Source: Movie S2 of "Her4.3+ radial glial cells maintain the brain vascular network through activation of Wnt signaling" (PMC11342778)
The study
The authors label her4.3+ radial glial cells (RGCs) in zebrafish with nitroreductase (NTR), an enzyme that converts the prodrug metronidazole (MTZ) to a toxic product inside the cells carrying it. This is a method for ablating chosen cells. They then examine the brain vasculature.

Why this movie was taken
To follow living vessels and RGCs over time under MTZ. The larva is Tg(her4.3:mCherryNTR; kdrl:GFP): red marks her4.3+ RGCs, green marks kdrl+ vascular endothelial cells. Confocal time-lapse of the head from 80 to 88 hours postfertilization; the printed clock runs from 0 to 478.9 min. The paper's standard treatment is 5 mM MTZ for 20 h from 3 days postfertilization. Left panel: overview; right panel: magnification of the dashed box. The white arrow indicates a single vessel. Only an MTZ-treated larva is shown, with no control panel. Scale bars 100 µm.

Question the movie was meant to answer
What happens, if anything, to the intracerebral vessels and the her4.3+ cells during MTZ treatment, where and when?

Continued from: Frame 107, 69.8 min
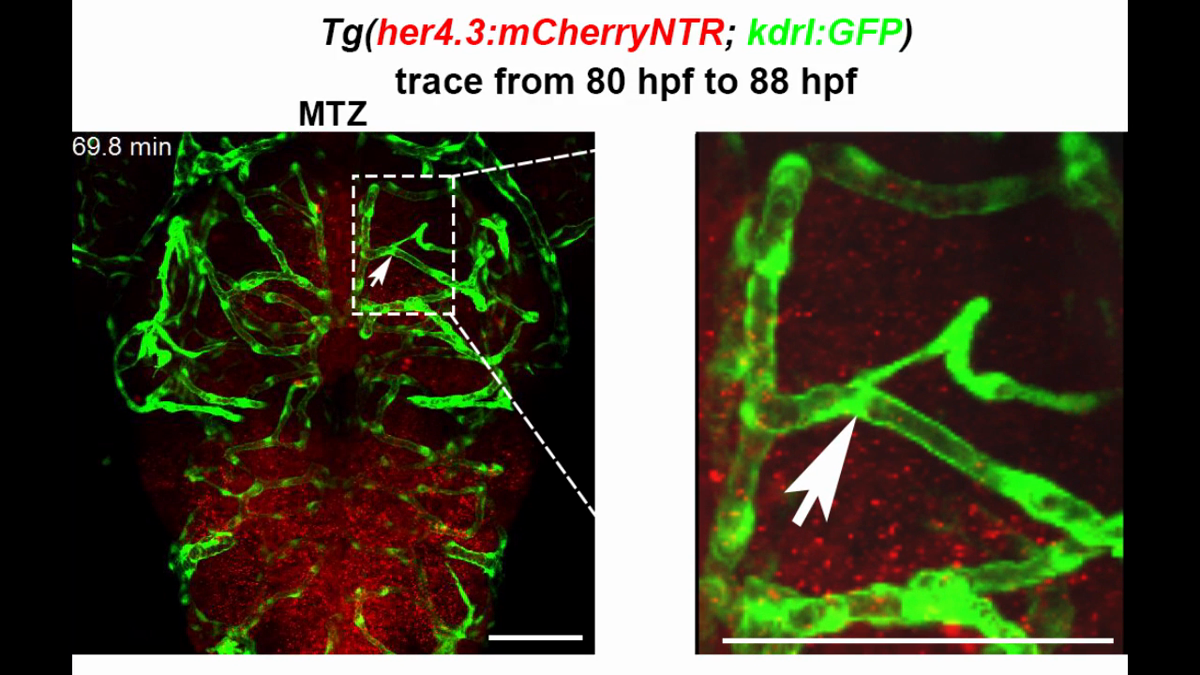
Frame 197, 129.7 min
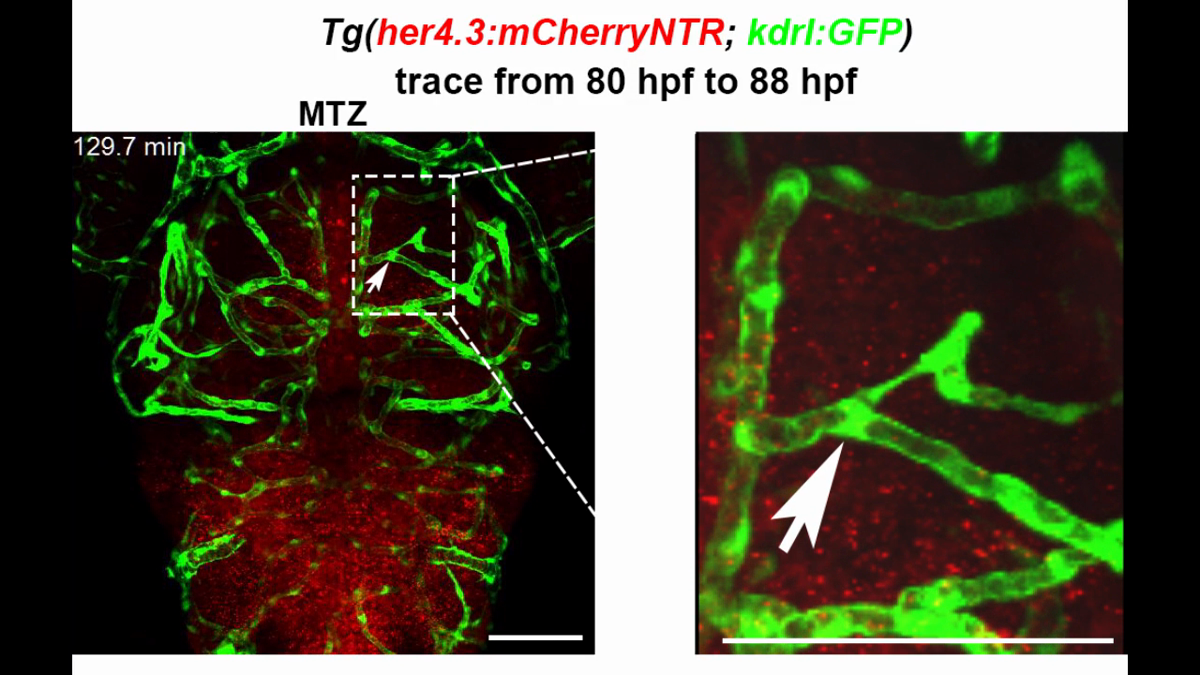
The endothelium is reshaping the unlumenized branch while the established tubes stay connected. By about 130 minutes, the bend between the fork and the side limb has drawn in, turning a rounded hook into a compact, triangular mass at the fork. The blunt tip keeps its distance from the arrowed junction, so this is mass shifting within the branch rather than growth or withdrawal of its end. Endothelial cell bodies are probably moving toward the fork, or the bend is straightening under tension.

The bridging strand was finest around 100 to 110 minutes and is no thinner now, so it is not narrowing progressively. Small dark spots within the fork and at the strand's base could be vacuoles or early lumen pockets, but no continuous lumen joins them. The side limb's far end stays a faint thread.

The longer limb remains open, with a slightly uneven wall and a bright swelling that keeps changing shape. her4.3 mCherry puncta persist beneath it, so the apparent sparsening was not sustained.

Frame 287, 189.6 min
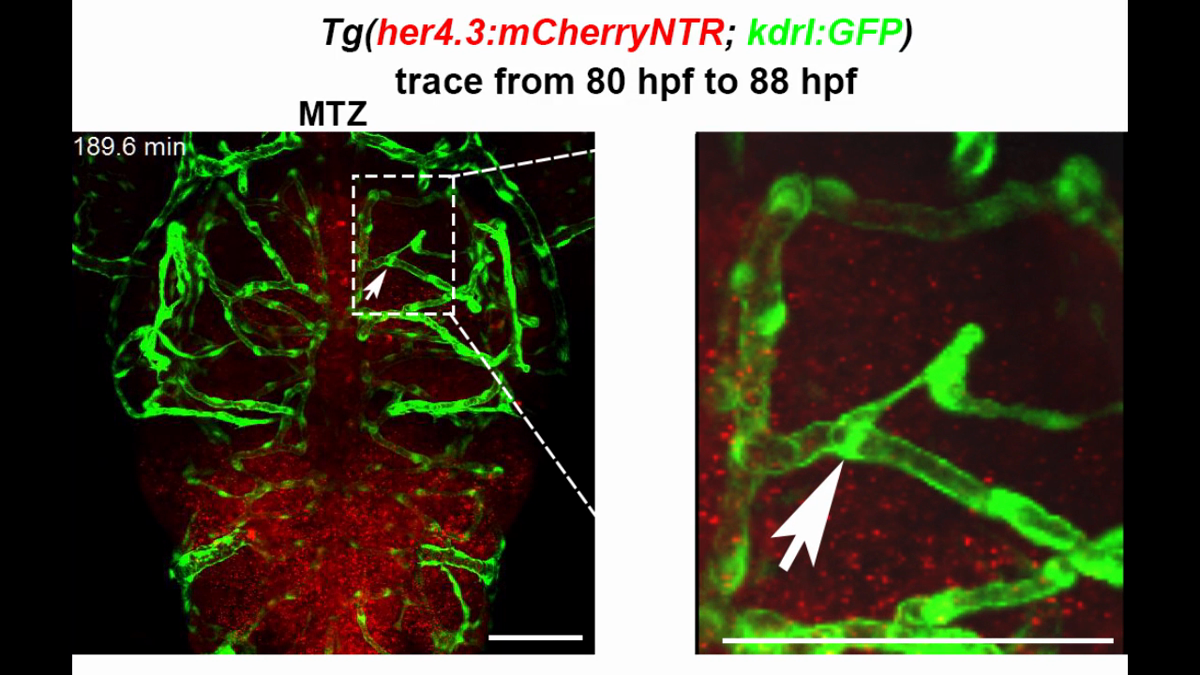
The endothelium is reworking the arrowed junction without dismantling it. From about 150 minutes a rounded, kdrl:GFP-outlined cavity appears where the strand leaves the junction. By 190 minutes it lies within the junction, beside the short limb. Lumen may be pushing into the strand's root, but a vacuole, a blood cell or a local bulge would look alike. The strand stays thin and unbroken with no lumen along its length. The short limb ballooned into thin-walled, rounded segments by about 160 to 170 minutes, then partly slimmed, probably reflecting changing pressure or passing blood cells. The longer limb stays open.

Around this vessel the inner midbrain network is paling on both sides, showing about a quarter less kdrl:GFP-positive area than at the start. Meanwhile outer vessels gain length already formed: the large transverse vessel at the midbrain-hindbrain boundary reaches some 30 to 40 µm closer to the midline on both sides, and a lateral trunk comes in and out of view. Wide tubes are unlikely to grow in step like this, so the imaged level has probably crept relative to the brain, and the paling cannot yet be called regression.

her4.3 puncta around the arrowed vessel are also about a quarter fewer, which bleaching or depth could explain as well as glial loss.

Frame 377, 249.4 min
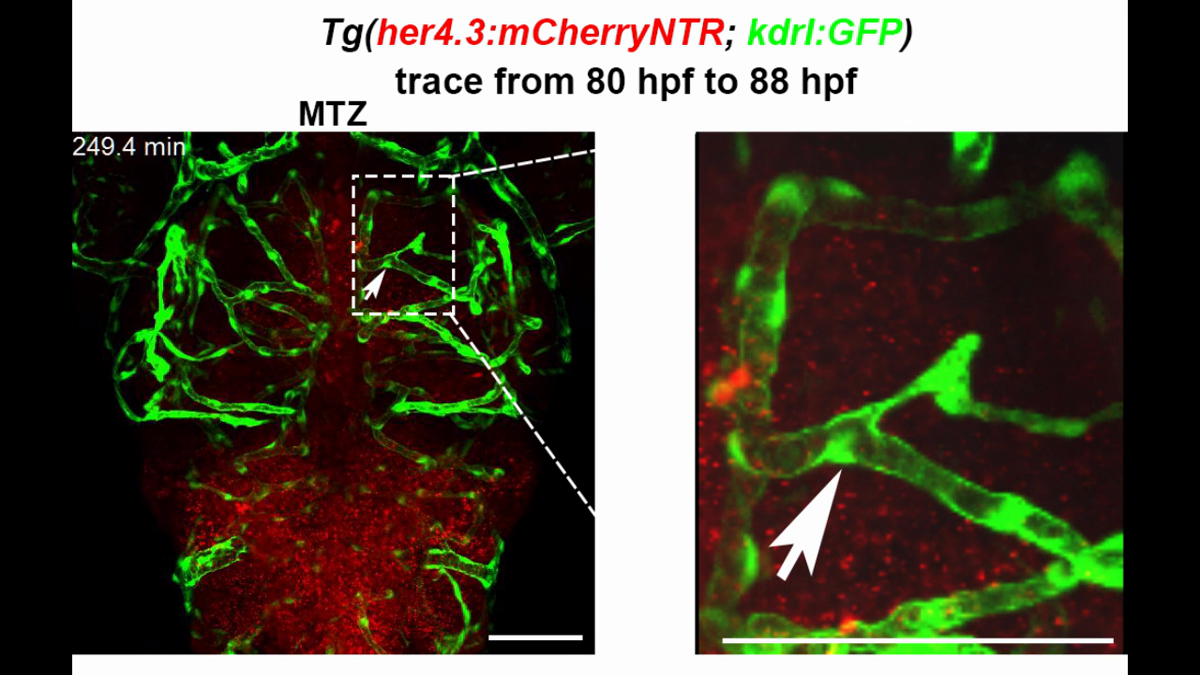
The endothelium is enlarging lumen at the arrowed junction instead of closing it. The rounded cavity I noted at 190 minutes has given way by about 240 to 250 minutes to a clear space at the strand's root, bounded by thin kdrl:GFP walls, while the bright endothelial mass has compacted against the opposite wall. This fits cavity fusion with the main lumen, or a cell body moving aside. The strand beyond remains intact, and the blunt tip has not clearly advanced or withdrawn. The longer limb stays open, its bright swelling more compact. Elsewhere the inner midbrain network keeps paling, to roughly 60 to 70 percent of its starting area, so this vessel is holding while its surroundings lose signal.

Large mCherry-positive bodies arrive beside the medial vessel near the short limb from about 210 minutes, changing shape and position through 249. They could be clumped debris from injured radial glia, perhaps carried by microglia, or labelled cells moving into view; no phagocyte marker distinguishes these. Similar bodies have been scattered through the midbrain since the start, so their arrival here does not mark the onset of glial injury.

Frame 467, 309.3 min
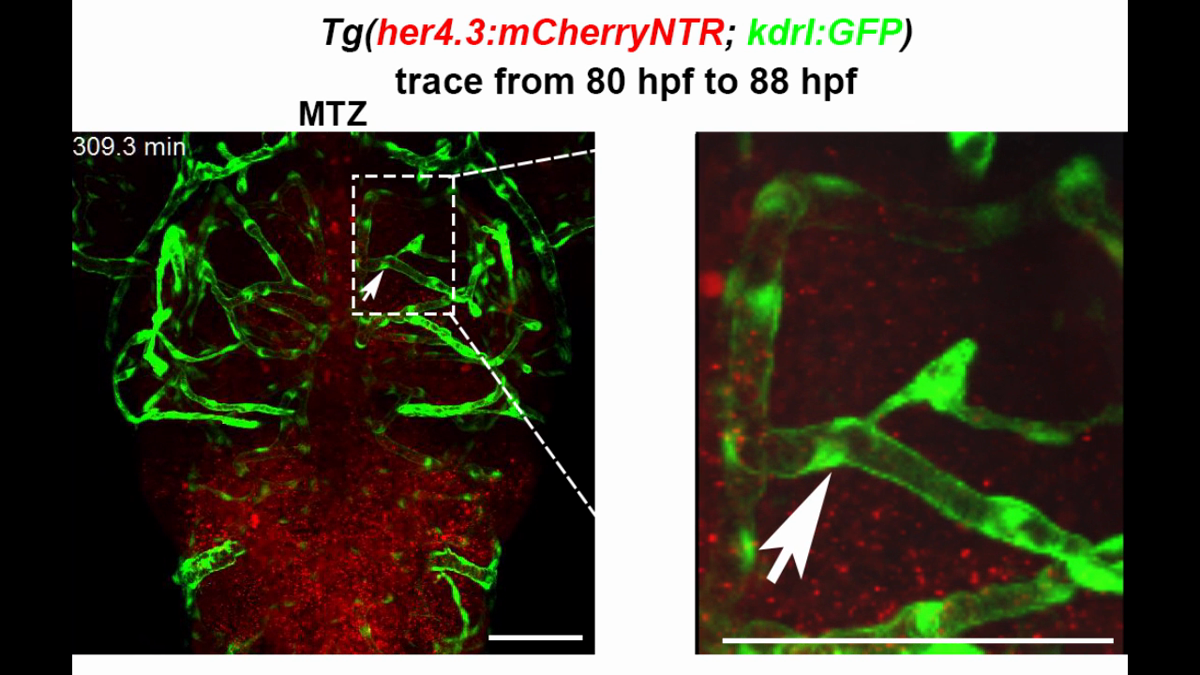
The endothelium seems to attempt a wider connection at the arrowed junction without sustaining it. The strand thickens from about 260 to 280 minutes, with hints of paired walls toward the fork, then narrows again by 300 to 309. Lumen may briefly have pushed in under pressure and failed to hold, although a passing cell body could look alike. The strand is still intact, the blunt tip has not retreated, and both main limbs stay open.

Small dark spots now stipple the fork, probably vacuoles, which could mean either lumen formation or stress. The side limb is thinner near the fork, with its GFP gathered into a swelling farther out, so endothelial cytoplasm may be redistributing along it.

The anterior and medial vessels fade with the rest of the inner midbrain network, which now covers about half its starting area on both sides, while the outer vessels hold theirs. A slow loss of endothelium and a slow shift of imaged depth would both do this, and the movie cannot yet separate them. her4.3 puncta here are about a third fewer than at the start.

The mCherry-positive cluster is out of this view near 259 minutes and then reappears. If it is one object, it travels about 25 µm anteriorly while rounding up, which favours a motile phagocyte over stationary glia, but without a marker it remains a guess.

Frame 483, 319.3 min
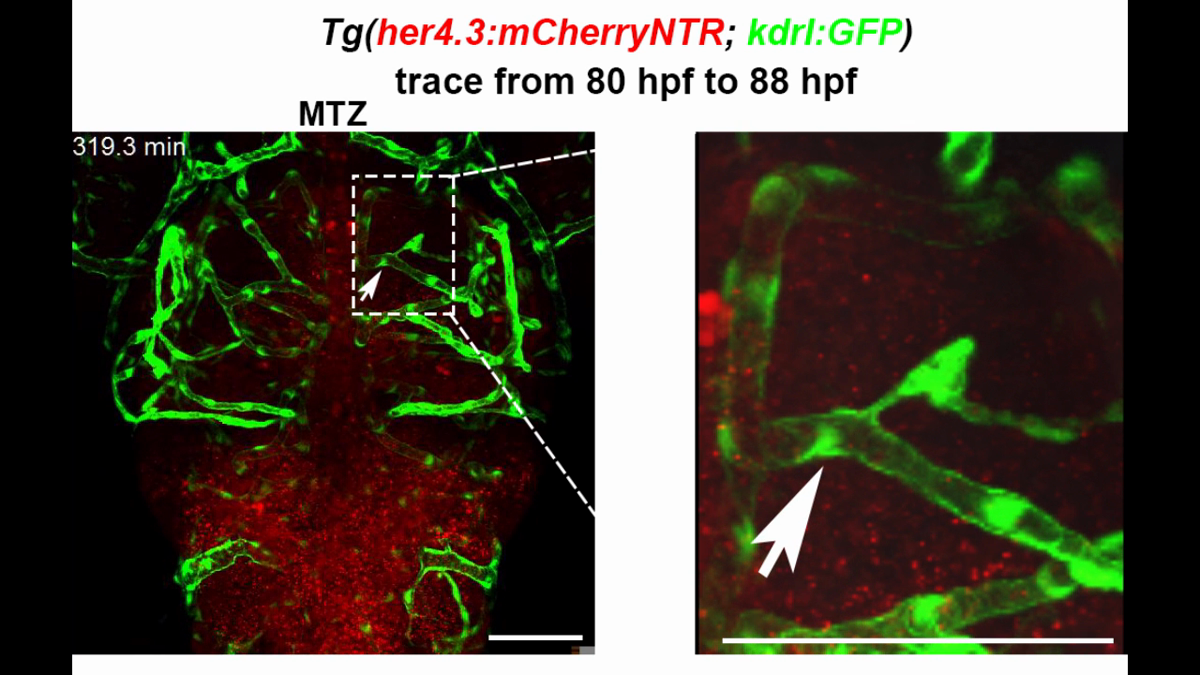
The endothelium thins its bridge to the fork further at about 319 minutes without cutting it. The strand is now slender from root to fork, with no paired walls, so the widening near 280 minutes was not sustained. The dark spots in the fork are fewer but have not all gone, so they could still be vacuoles or gaps in the cytoplasm; they have not joined into a lumen. The blunt tip has not withdrawn, so pruning remains only a possibility.

The established tube stays open. The bright masses at the junction and in the longer limb have become more compact, probably as endothelial cell bodies change shape around a persistent lumen. The anterior connection is fainter, while the lateral trunk outside the tectum comes fully back into view at the same moment, so part of this step may be depth.

Beside the medial vessel, the mCherry-positive body now has a second lobe. Debris gathering in a phagocyte, or another labelled cell arriving, could explain this. Scattered her4.3 puncta persist.

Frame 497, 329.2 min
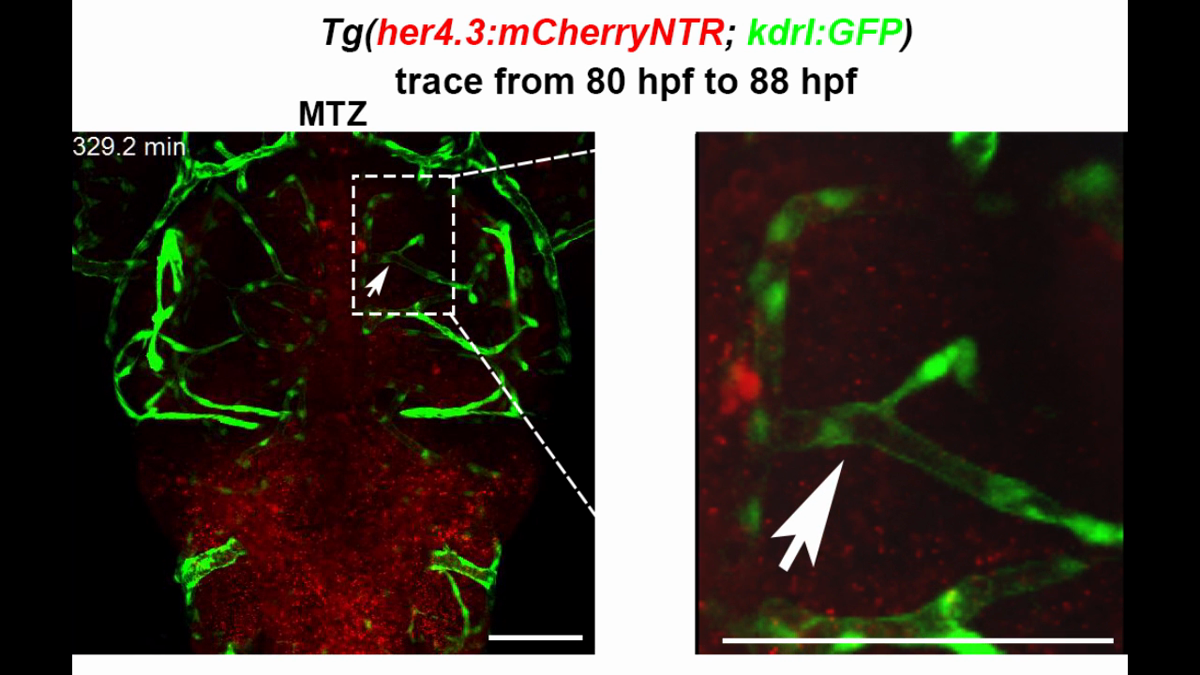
The endothelium shows its first abrupt loss, spread over the whole inner brain. Within ten minutes the kdrl:GFP-positive area of the inner midbrain falls to about a third on both sides, while the large outer vessels lose far less. Around the arrow, the side limb fades to a stub, the triangular fork slims to a small hooked mass, and the longer limb looks narrower and appears separated from the vessel behind. her4.3 puncta in the same tissue drop by about half, their largest single fall so far, and hindbrain mCherry dims by about a fifth.

So many structures changing in one step suggests that a shift in imaged depth or signal, or sudden clouding of the tissue, explains part of it. The side limb and fork are still good candidates for true withdrawal, since that branch never held a clear continuous lumen and may lack stabilizing flow; staying absent once neighbours recover would support it.

The arrowed junction remains connected, paired walls still enclose lumen in the longer limb, and the strand is unbroken.

The mCherry-positive body now lies nearly 20 µm farther posterior along the medial vessel. If it is the same object, this reversal fits a motile cell, perhaps a phagocyte carrying debris.

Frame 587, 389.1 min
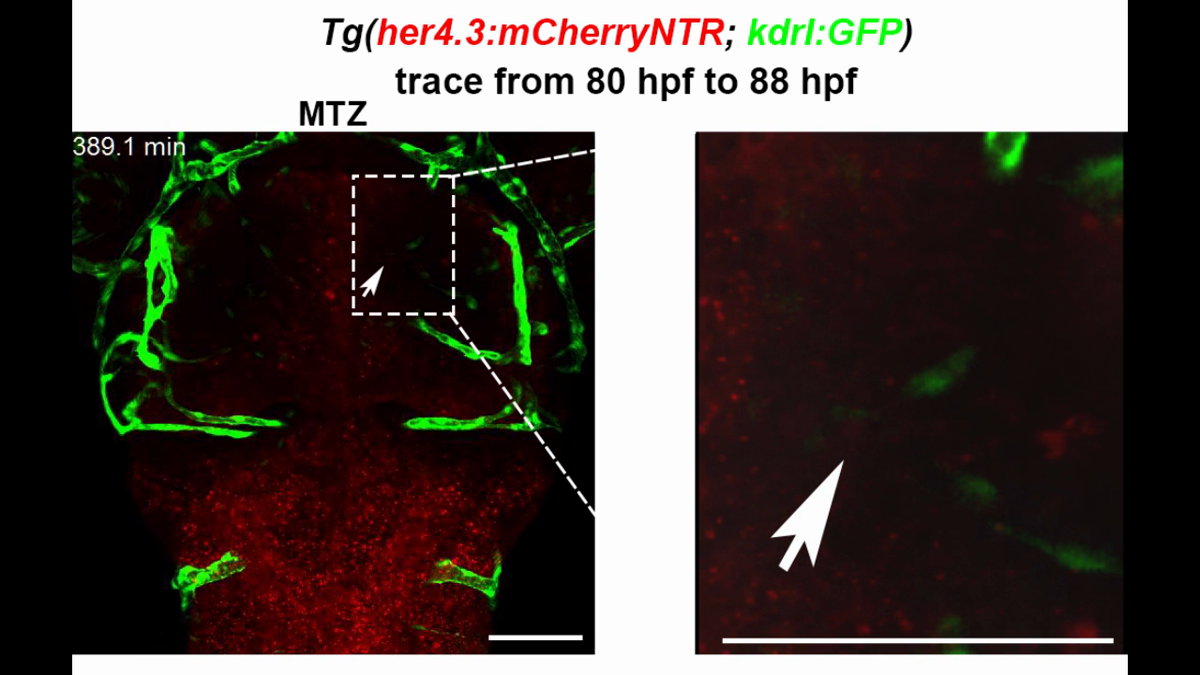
The intracerebral endothelium loses its visible continuity over this hour, in order from medial to lateral. By 339 minutes the short limb no longer reaches the medial vessel, which itself fades over the next 20 minutes. The longer limb's thin walls then dim, a gap opens in the strand around 370 to 380, and by 389 only isolated kdrl:GFP patches remain where the arrowed vessel was.

The lateral trunk regains its full visible length by about 340 to 350 minutes, yet the side limb and inner network do not come back, so a brief focus swing cannot explain their loss. In other work, midbrain pruning runs through thinning and collapse before a segment vanishes (PMC3419171). Here paired walls around an open lumen persist while dimming in place, with little sign of retraction. That suits dying or dimming endothelium, tissue clouding, or a lasting change of depth better than ordinary pruning.

her4.3 puncta in the magnified midbrain fall by about 60 percent over the same hour, while hindbrain mCherry stays nearly level, so glial and endothelial signals decline together here. The medial mCherry-positive cluster is gone by about 359 minutes, and a fainter one appears laterally at 389; nothing shows they are the same object.

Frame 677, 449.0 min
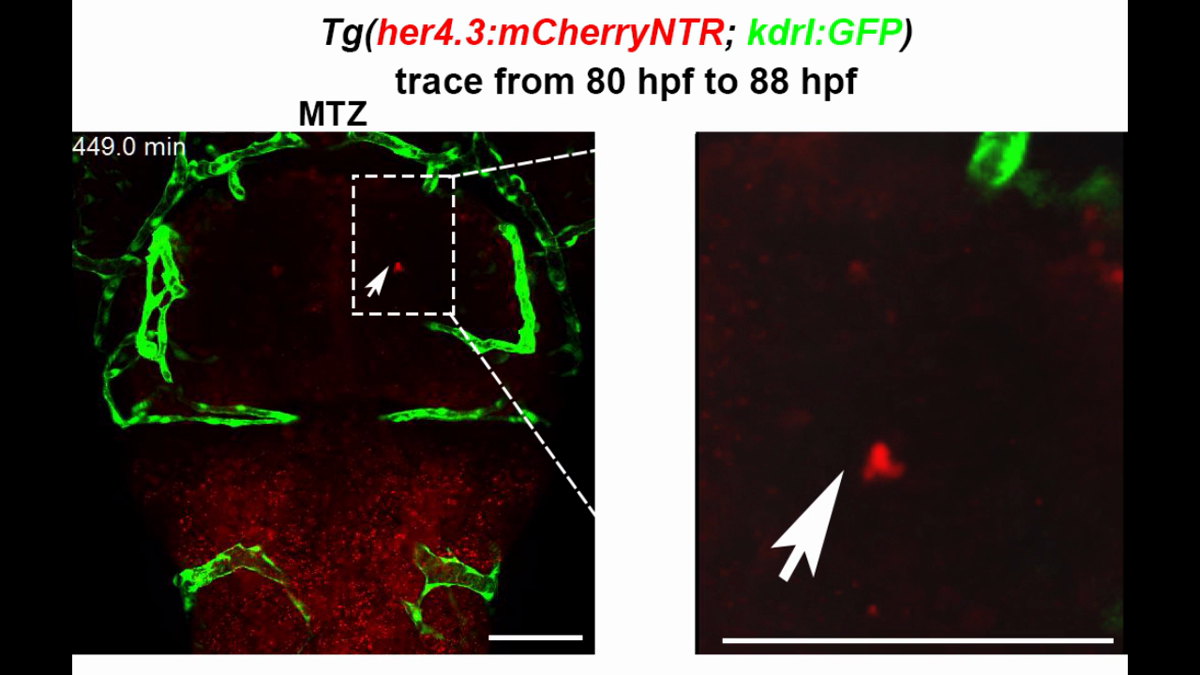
The midbrain endothelium now has no recognizable network around the arrow: the last isolated kdrl:GFP patches vanish between 389 and 399 minutes and do not return. The midbrain her4.3 puncta, already sparse by then, decline to about a tenth of their starting number by about 410 minutes and stay low. Complete regression alongside glial loss would end this way.

Hindbrain vessels meanwhile regain long, fully formed segments, each more than 50 µm within ten minutes, and lose them again, far too fast for sprouting. The imaged depth therefore still swings. One of these loops was also in view at about 319 minutes, when the arrowed vessel was plainly visible; now the loop returns without it. That weakens depth as the whole explanation, though it does not prove destruction. The bright outer vessels show no comparable loss.

An mCherry-positive cluster appears where the junction used to be at 409 minutes. It then creeps about 10 µm laterally and posteriorly over 40 minutes, its lobes rearranging and finally compacting and brightening. Clumped debris from dying cells, probably inside a phagocyte, would behave like this, as could a rounded injured glial cell. The hindbrain keeps abundant her4.3 puncta, so reporter loss is regional or depth-dependent rather than global.

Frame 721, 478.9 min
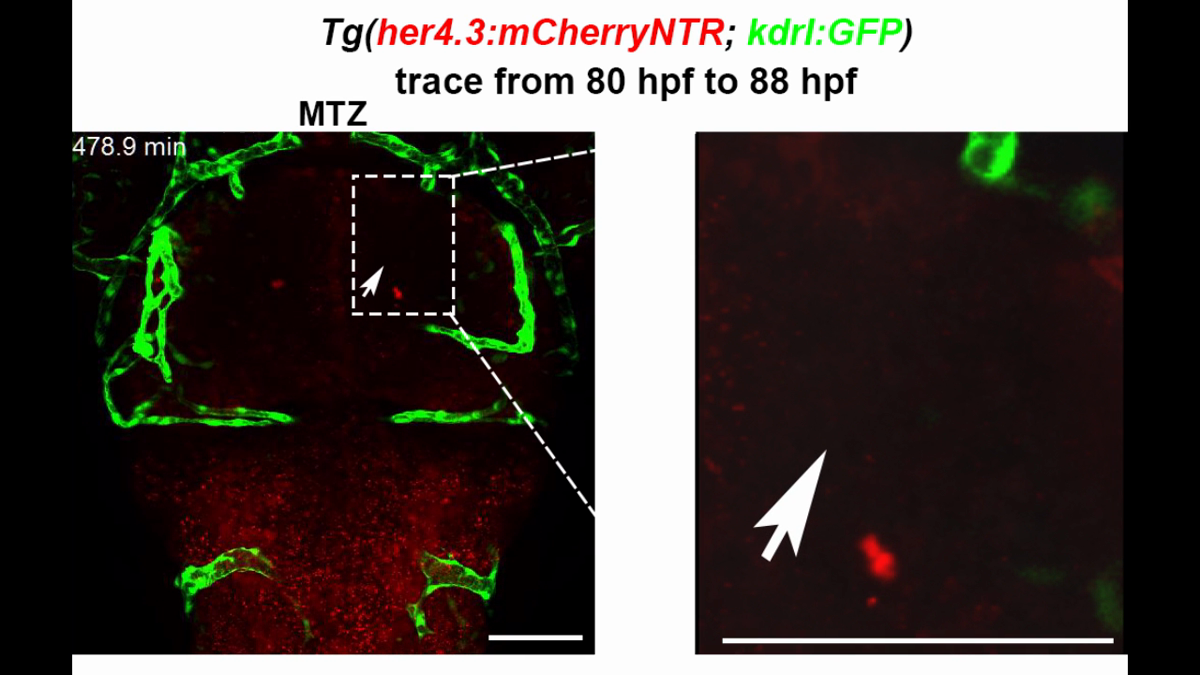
The midbrain tissue ends the recording without any visible endothelium at the arrow, while mCherry-positive material keeps moving through the space. If it is one object, the cluster travels about 15 µm posteriorly and medially by 459 minutes, then slows and turns laterally, ending about 25 µm behind its start. Its lobes separate into two bodies, then gather again. A second cluster appears anteriorly at 459 minutes and has left this region by 479. Nearby vessels hold position, so tissue drift cannot explain this travel. I now think a stationary injured glial cell is less likely than a phagocyte, probably microglial, carrying labelled debris.

The arrowed vessel stays absent for the last 80 minutes, consistent with regression under MTZ, while the large outer vessels persist. A hindbrain vessel branch shortens and partly reappears, so depth still fluctuates, but none of these swings brings the arrowed vessel back. Hindbrain her4.3 signal has also eased by roughly a third since 319 minutes, with many puncta remaining. Without a control in this recording, it alone cannot prove that glial loss destroyed the vessel.

